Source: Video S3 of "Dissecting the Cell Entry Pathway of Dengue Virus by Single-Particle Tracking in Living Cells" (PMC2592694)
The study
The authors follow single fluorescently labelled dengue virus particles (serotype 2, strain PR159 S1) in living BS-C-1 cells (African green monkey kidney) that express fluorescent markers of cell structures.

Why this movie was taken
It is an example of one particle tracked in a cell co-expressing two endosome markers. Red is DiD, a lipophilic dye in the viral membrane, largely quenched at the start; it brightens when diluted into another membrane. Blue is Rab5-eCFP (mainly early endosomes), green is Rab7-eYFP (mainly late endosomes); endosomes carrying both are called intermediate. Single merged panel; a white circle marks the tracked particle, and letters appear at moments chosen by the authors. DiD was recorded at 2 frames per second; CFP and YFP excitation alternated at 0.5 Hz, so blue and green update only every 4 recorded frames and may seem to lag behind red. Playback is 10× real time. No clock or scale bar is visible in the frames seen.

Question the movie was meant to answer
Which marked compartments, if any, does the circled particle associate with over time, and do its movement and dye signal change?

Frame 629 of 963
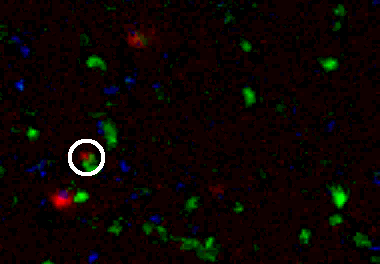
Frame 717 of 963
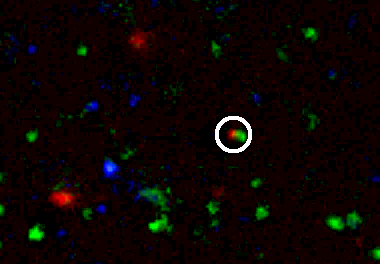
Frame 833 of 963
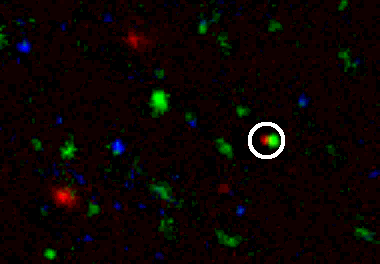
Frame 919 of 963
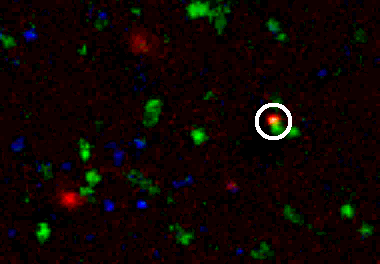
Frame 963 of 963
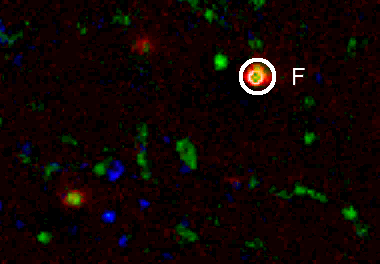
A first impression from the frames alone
DiD rises in two stages: a raised plateau, then an abrupt jump. Seen: DiD climbs to nearly twice its earlier level from about frame 890, stays raised through frames 908, 919 and 935, then at least doubles and spreads within about a second at the end. The neighbouring bright DiD particle does not brighten with it. Known: DiD reports lipid mixing, and restricted hemifusion can precede full mixing. Inference: the plateau could be partial lipid mixing lasting roughly half a minute before unrestricted mixing. The first rise begins around a fast run, so a depth change is a strong alternative.

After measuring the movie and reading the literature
Virus dye brightens gradually before the fusion flash
In one dengue particle, the only one in these movies whose fusion flash is visible, the membrane dye climbed gradually to about two and a half times its earlier level over the last 35 or so seconds before the flash, and the movie cannot say whether dye was already leaking out or something else changed.

First, what could not be tested: unclipped dye signal, depth, a second dye on the virion and release of viral contents are all missing. The count is one particle and one visible flash, and the paper's second fusion movie does not repeat the pattern.

A labelled dengue virion stays dim until its membrane joins the endosome's and the dye spreads. The first reader saw two stages, a raised plateau and then a jump. The brightening is real. Summed red signal was about 13k through frames 761-889, then 21.6k, 26.6k, 33.5k and 34.8k in windows up to 959, and at least 88k at 961-963. The last 35 frames were 2.4 times the 35 before the rise; no earlier pair of windows changed upward by more than 1.8. It is a climb rather than a plateau: only the last 14 seconds are flat, and a ramp fits as well as two steps. The flash is abrupt, but clipping makes its size a lower bound.

The cause is untested. The climb starts in fast, blurred runs, when depth may change. The same particle lost over half its signal around frame 337 without fusing, as neighbours dimmed. One neighbour also brightened by about half early in the climb, though it was recovering from a dip and did not follow the later part; the brightest one fell. Against a depth change, light in the unclipped surround rose almost fivefold with the core, the spot did not sharpen, and the earlier dimming looked different, with the core fading and the surround barely changing. Clipping and blur weaken these tests.

The other fusion movie crept up about 1.4 times with reversible swings and ended before a large jump was visible. Three other movies were uninformative: two short clips without a marked fusion and one surface-motion movie with no flash seen.

The paper reports fusion at F but no earlier rise and no dye trace; Figures 1-4 and S1 were viewed and none shows this particle. The nearest work found slow endosomal dye release from single influenza virions, after correcting for focus. 'Restricted hemifusion' is a poor name here, because in dengue that state was described as not supporting lipid mixing.

I give slow lipid transfer about 36%, depth or illumination 32%, several particles or merging carriers 15%, other dye dilution 10%, display effects 7%. What is left as new is small: a possible slow-then-fast order in one dengue particle.

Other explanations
1. Depth/focus or local illumination change of the moving carrier: ~32% (lowered from 45% after). FOR: rise begins in a run with steps up to ~20 px per kept frame; the same particle fell to 0.45x around frame 337 with no fusion, with three neighbours also dimming; N2 partly brightens at the start; Methods require only 'roughly within the focal plane'. AGAINST: spot does not sharpen (sigma 3.4-3.6 to 3.8-4.2 px), ring rises ~5x, level is twice the bright early period, no reversal.
2. More than one labelled particle in the carrier fusing in turn, or an endosome merger bringing dye: ~15%. FOR: the spot is wider, late endosomes merge (authors' E). AGAINST: no second red spot seen joining at 877-915; two steps not preferred. A Rab7 object touches the carrier at 957-959 and is apart at 961, too late for the rise.
3. Dye dilution without fusion (virion breakdown, transfer to luminal lipid): ~10%. Untested.
4. Clipping, display scaling, halo or codec: ~7%. Background flips 0/8/16, but a fixed background and the unclipped ring keep the rise.

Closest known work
PMC3974867 (opened) is nearest: single DiD-labelled influenza in endosomes usually dequenched over minutes, fast events were uncommon, and the authors infer that the first membrane connection impairs lipid movement. Same: dye, endosome, slow rise. Differs: influenza; depth corrected with a second dye. Left as new: only a slow rise followed by a fast jump, in dengue, in one uncorrected trace.
PMC2951369 (opened): dengue stalls at restricted hemifusion without anionic lipids; bulk and cell assays, and that state does not support lipid mixing, so it would not by itself brighten DiD.
PMC3764215 (opened): R18-labelled JE-VLPs (and fewer YFV) show sudden dequenching, then a ~251 s plateau AFTER it (n=14), gradual rise with inhibitors. Differs in order, dye and virus.
PMC4293572, PMC3578201: search abstracts only, single-particle hemifusion kinetics in vitro.
Earlier single-virus DiD papers of this group were not found or not open.

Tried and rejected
Duplicate or spliced frames: none. Field-wide gain: neighbours disagree (brightest falls, N2 recovers then falls), so not uniform; my first wording that no neighbour rises was wrong and is corrected. Excitation-phase bleed-through: rise in both phases. Background flips: fixed background keeps it. Single step: BIC worse by ~39. Position in field: same-height comparison still rises, but only 3 vs 8 frames and x differs by ~14 px. Depth seen jointly in Rab7: red-green rho 0.15, p=0.24 over 831-959, 0.25, p=0.004 over 700-959; weak because green lags and is misplaced in fast runs. Width and wing tests: against simple refocusing, but the clipped core and motion blur limit them. True jump size: not recoverable. S1: red sum falls then stays level, measured with an imperfect background, not used.

